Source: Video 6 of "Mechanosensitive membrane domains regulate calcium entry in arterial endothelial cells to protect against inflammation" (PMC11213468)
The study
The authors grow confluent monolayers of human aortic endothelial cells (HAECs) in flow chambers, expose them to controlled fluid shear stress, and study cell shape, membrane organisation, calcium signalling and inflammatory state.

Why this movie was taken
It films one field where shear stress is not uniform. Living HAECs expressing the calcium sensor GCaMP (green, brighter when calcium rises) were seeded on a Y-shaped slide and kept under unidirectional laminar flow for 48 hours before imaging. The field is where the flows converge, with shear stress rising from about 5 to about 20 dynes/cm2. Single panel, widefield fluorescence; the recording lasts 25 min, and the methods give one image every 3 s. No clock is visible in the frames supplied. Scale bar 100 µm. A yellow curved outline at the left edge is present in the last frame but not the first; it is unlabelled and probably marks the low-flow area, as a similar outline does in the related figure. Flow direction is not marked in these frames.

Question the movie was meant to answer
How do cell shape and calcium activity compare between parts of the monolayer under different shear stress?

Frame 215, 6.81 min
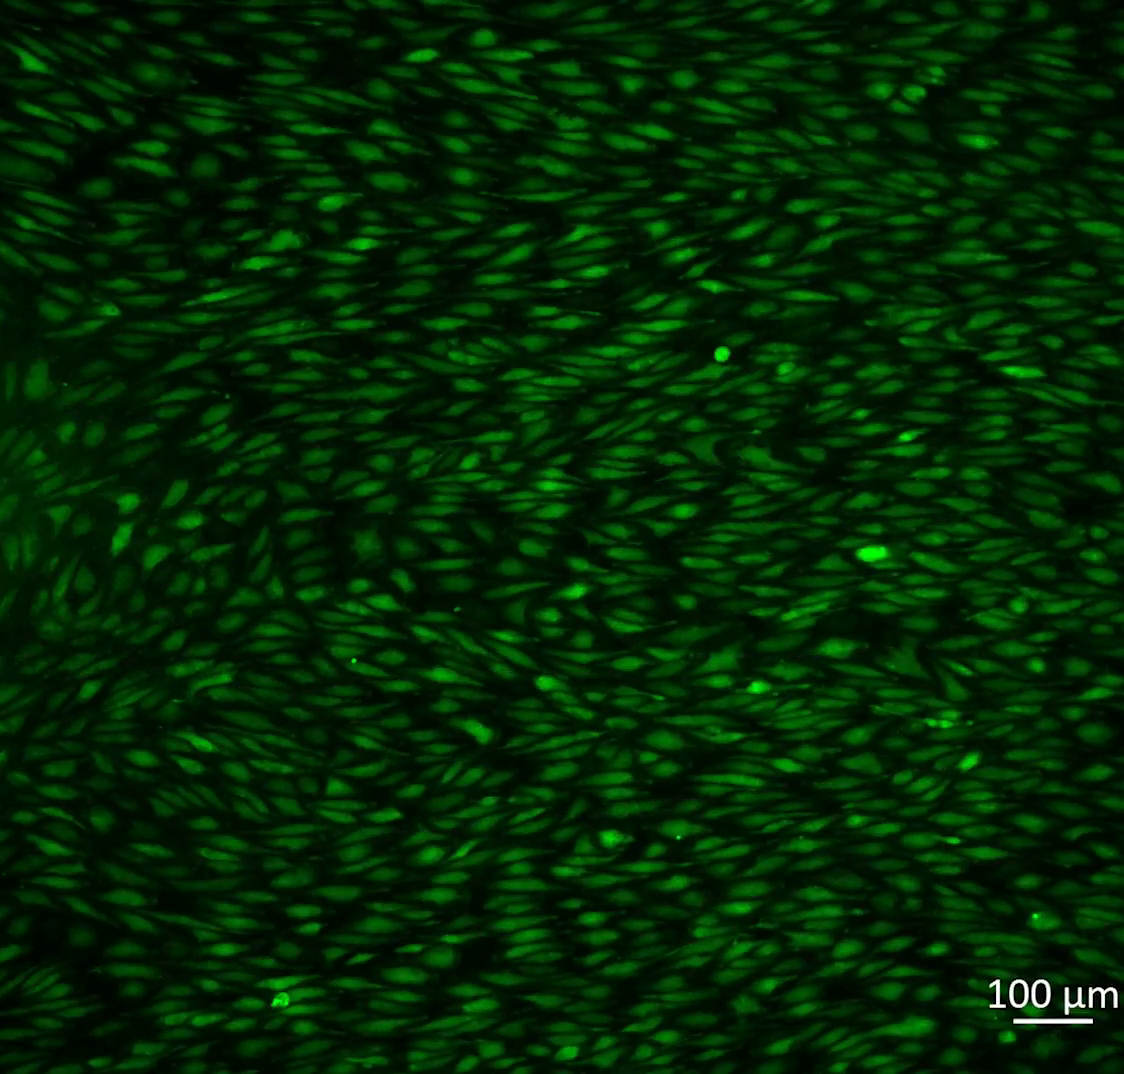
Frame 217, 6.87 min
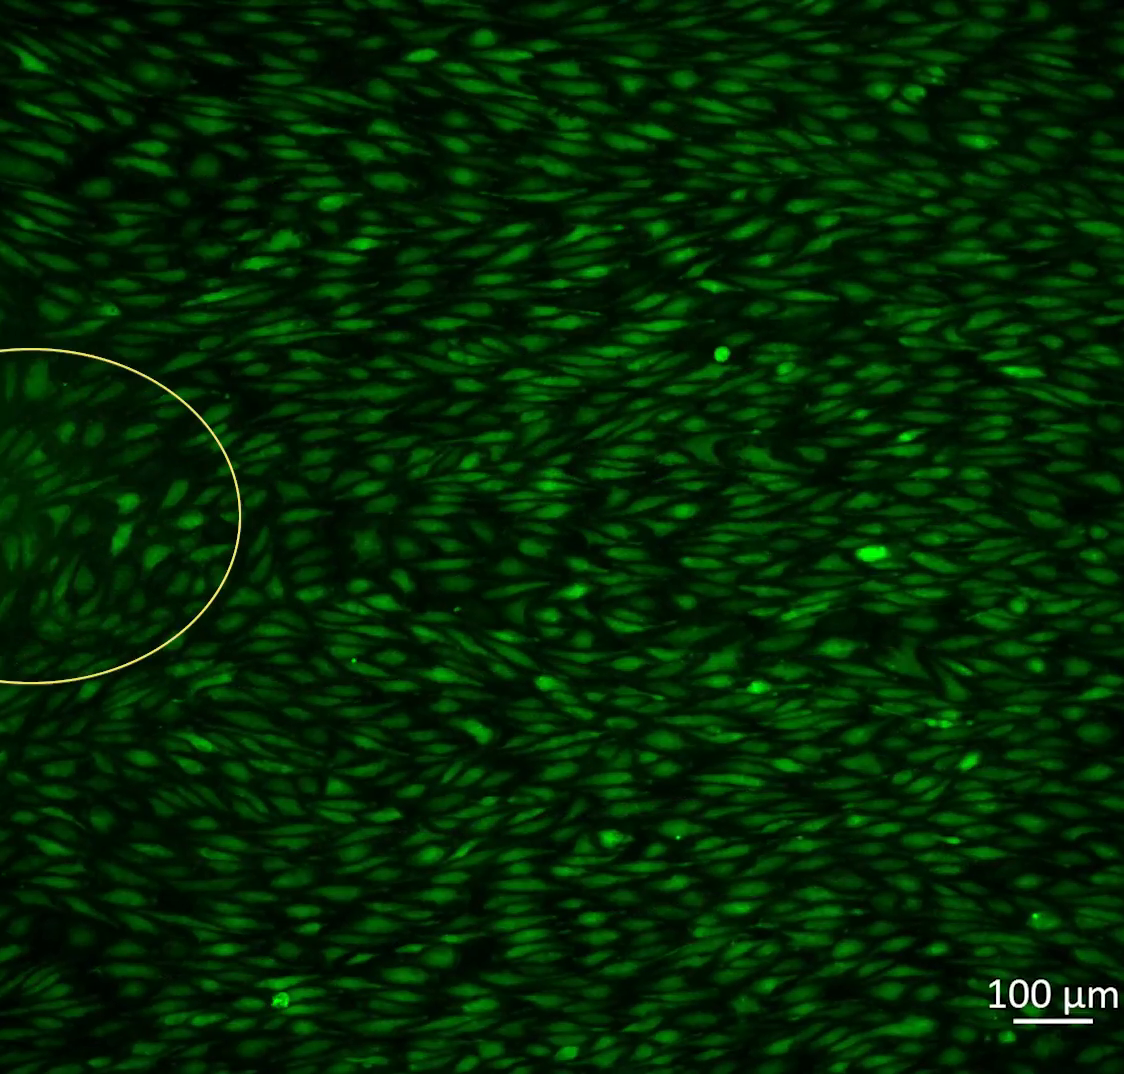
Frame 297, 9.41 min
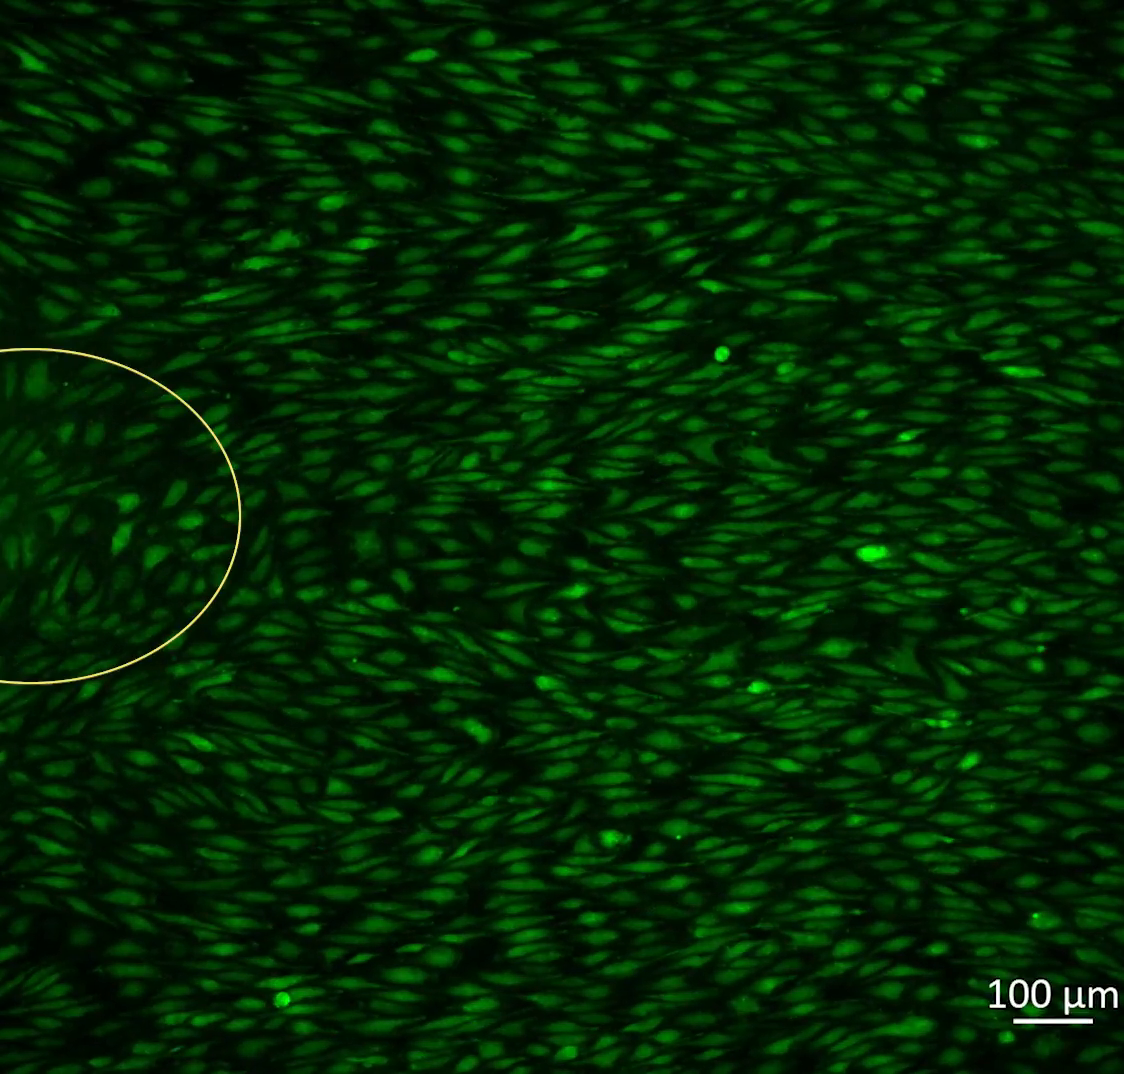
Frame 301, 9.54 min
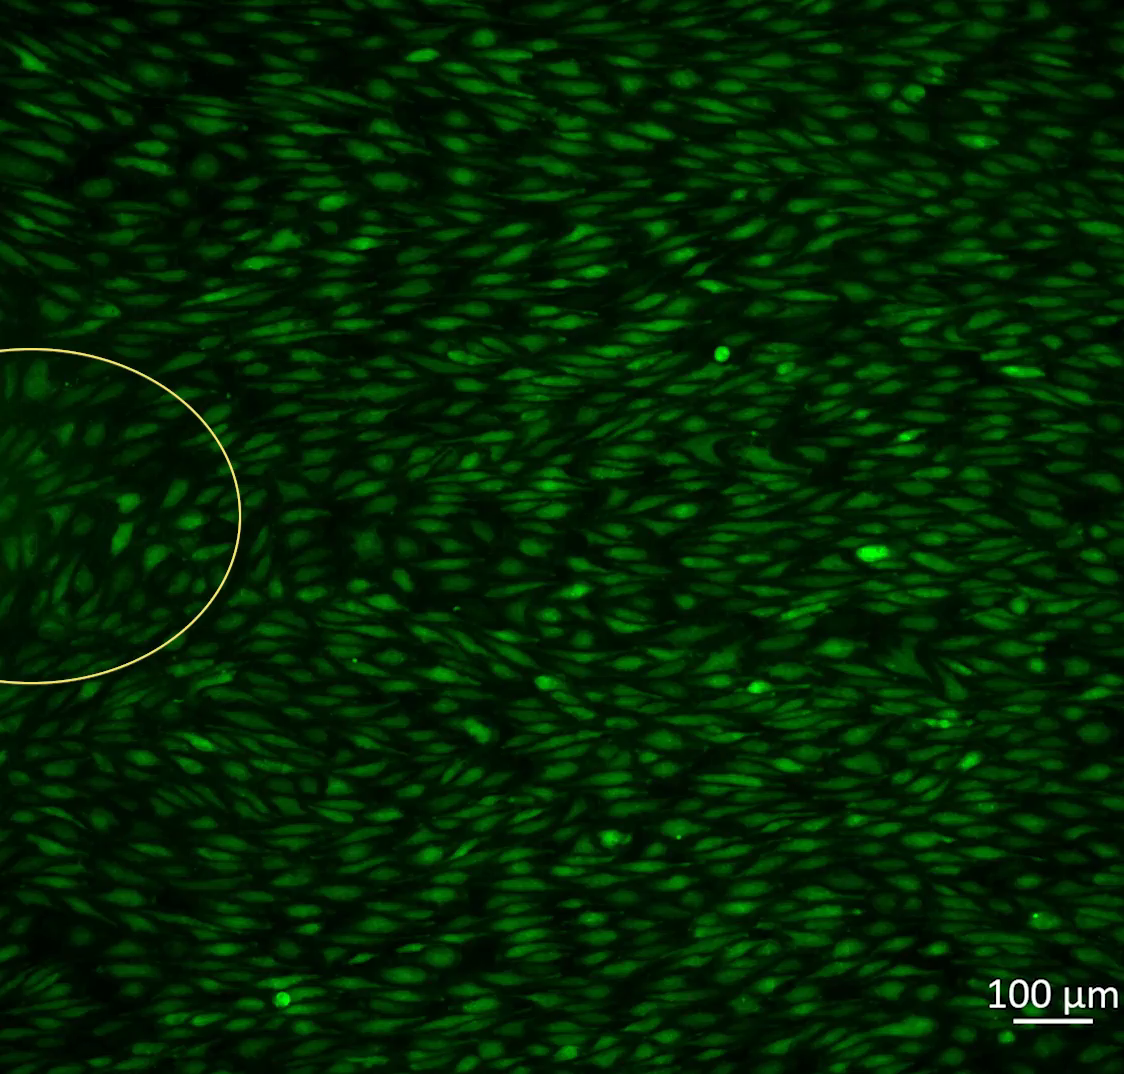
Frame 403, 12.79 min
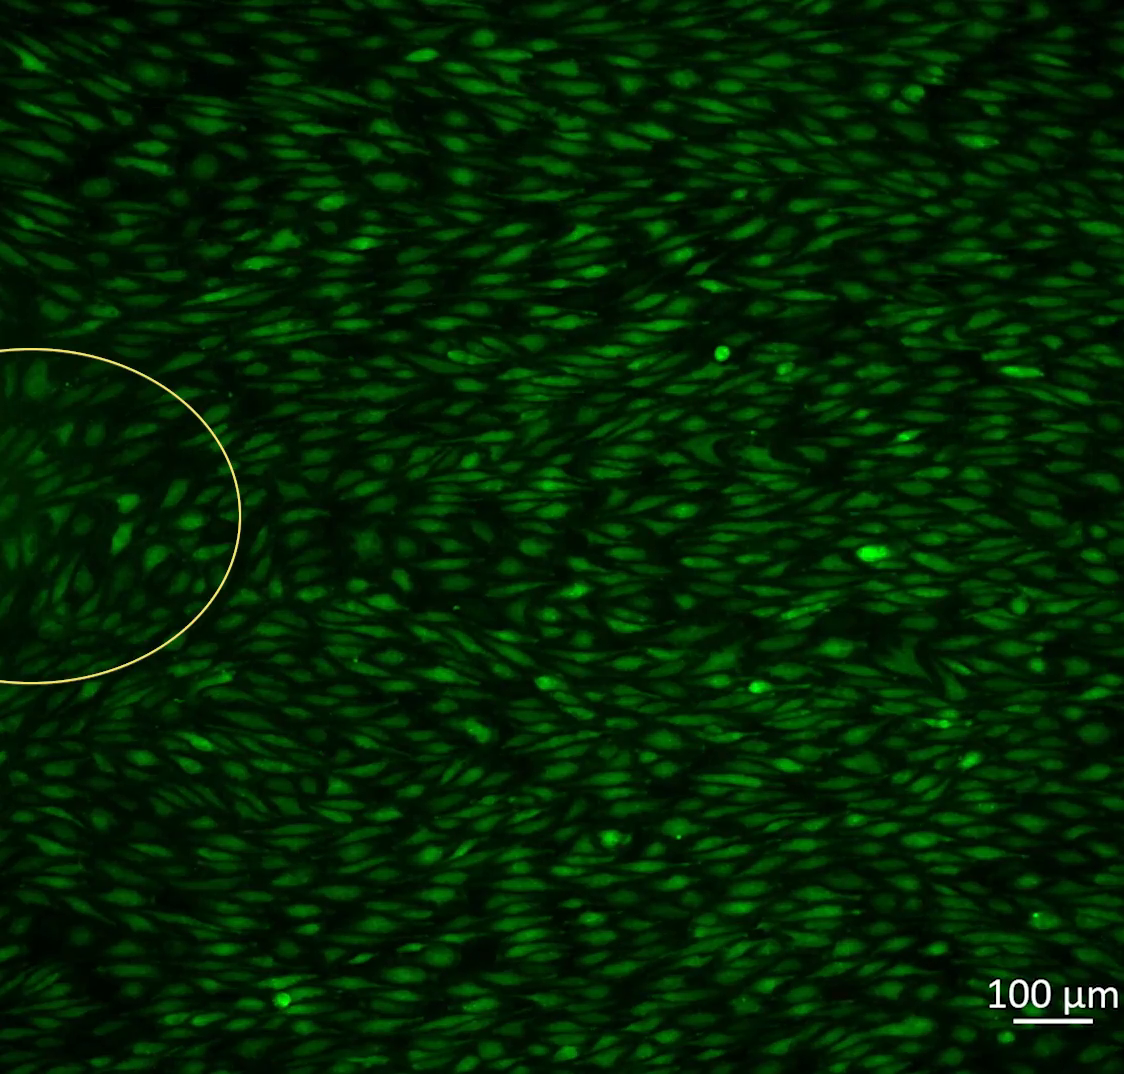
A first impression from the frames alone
Calcium rises confined to the downstream ends of high-flow cells, with the same sites firing again. Seen: small GCaMP flashes, mostly lasting one recorded image, light thin processes whose cell body tends to lie upstream, while the bodies stay near rest. The notes count about 230 flashes and about 48 recurrent sites, against about 11 expected by chance, and at most one flash in the pocket where about twelve would be expected from its cell number. Established: shear releases ATP at caveolae-rich regions, where P2X4 admits calcium. Inference: a cell adapted to flow keeps a persistent calcium-entry site at one pole, so signalling as well as shape is polarised. Shear and alignment change together here, so the cause is not separated.

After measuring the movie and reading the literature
Calcium flashes at downstream tips of flow-aligned cells
In this movie, artery-lining cells stretched by strong flow make brief local calcium flashes, at 135 of 198 sites with the cell body on the upstream side, and far fewer flashes appear in the low-flow pocket; this is the central published result of the source paper.

One part of the claim fails: the flashes are not confined to downstream ends. The body lies upstream at 135 of 198 sites, so 63 do not fit. Borders are invisible, so this is a proxy, and no drug, second colour or flow reversal exists in this movie.

The flashes themselves are real. After a frozen title section, a detector finds 349 brightenings against 17 darkenings. The mean rise is about 48 grey levels at the site and near zero 28 px away: a small compartment rises and the cell body does not follow.

The bias is clear: 68% against 50 +/- 2.6% at matched random points. The same spots fire again: 48 of 198, where chance gives about 19. The first reader's 48 holds with a stricter chance level.

The low-flow pocket has 1 of 330 events, where 12 (from neighbours) to 19 (from the whole field) would be expected. Synthetic flashes there are all found, but those were easy ones, and at a lower threshold a few weak flashes appear. The pocket is much quieter, not silent. Elsewhere the rate does not rise smoothly along the channel.

Other movies agree within limits. Video 1 gives 990 events, body upstream in 63%, without its own chance level; Video 5 (high flow) 116, Video 4 (low flow) 12 with 7 negatives, not per cell. In the one cell of Video 10, downstream peaks number 5 in flow, 0 in static, 3 on reflow, though the middle peaked with some and once in static, and the image dims there.

None of this is new in kind. The paper cites this movie for this result. It reports downstream activity in over 70% of active cells, maps spikes in this field with a nearly empty pocket (Fig 3B) and traces one downstream end spiking repeatedly (Fig 2B). Its own 23-36% upstream activity also argues against confinement.

The cause is untested here. A calcium-entry site at one pole tied to caveolae fits the paper. The channel it supports is TRPV4: GSK205 and EGTA stop the spikes, while store depletion and a Piezo blocker do not. P2X4 is not supported as the main route. ATP was not tested and remains possible as a trigger, as in mouse pulmonary artery. Shape and shear are separated only in the paper's text.

One loose end: events fall from 196 to 53 between first and last thirds with stable focus, unlike Video 1. In one movie with unknown handling, it is a note, not a finding.

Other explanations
1. ATP released at caveolae opening P2X4 (the first reader's mechanism), about 5% as main route. For: shear-evoked ATP release and Ca2+ influx start in caveolae-rich regions (PMC6297820). Against: there the rise spreads through the whole cell, here the body stays flat; GSK205 suppresses the spikes. Not excluded as a trigger of TRPV4: ATP-P2Y2-TRPV4 on a caveolin-1 scaffold exists in mouse pulmonary artery (PMC8448527); the source text has no ATP or P2X4 test.
2. PIEZO1, about 3%. For: a shear sensor. Against: GsMTx-4 had no effect.
3. Debris or compression noise as the main source, under 3%. For: most events last one image; a few static bright specks exist; no second channel. Against: 349 vs 17 polarity, position and recurrence above chance.
4. Pocket difference from detectability, about 5%. Against: synthetic recovery 100/100. For: easy synthetic flashes only; thinner processes or lower GCaMP untested; weak flashes do occur there.
5. Cell shape rather than shear. Not separable in this movie. The paper's text says cells elongated without flow do not oscillate (Fig 4D and Video 11 not opened).

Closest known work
Nearest: PMC11213468 (opened; the source). Same movie, downstream location, repeated spikes, low-flow contrast and mechanism. Left as new: only the count of recurrent sites against chance in Video 6 (48 vs ~19) and the unexplained fall in events.
PMC6297820 (opened): shear-evoked ATP release and Ca2+ influx at caveolae-rich regions; an acute response spreading as a wave. Cites Yamamoto 2011 (not opened).
PMC8448527 (opened, passages): TRPV4 sparklets on a caveolin-1 scaffold driven by ATP, mouse pulmonary artery; no downstream polarity in the passages read.
PMC5696341 (opened, passages): NOTCH1 clusters at the downstream pole and repolarises within 1 h of flow reversal; a protein, not flashes.
PMC5698423, PMC7948745, PMC7139994: search openings only.

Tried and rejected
Rejected: drift, focus loss, and compression noise or debris as the main source; haze hiding flashes in the pocket; strict downstream confinement (135/198); complete silence of the pocket (weak flashes at low threshold); a smooth rise of rate along x; P2X4 as main route. Not run: Video 1 chance levels, cell-number normalisation of Videos 4 and 5, Video 7 scoring. Checks failed on memory or syntax; a check had saved its filtered stack first.

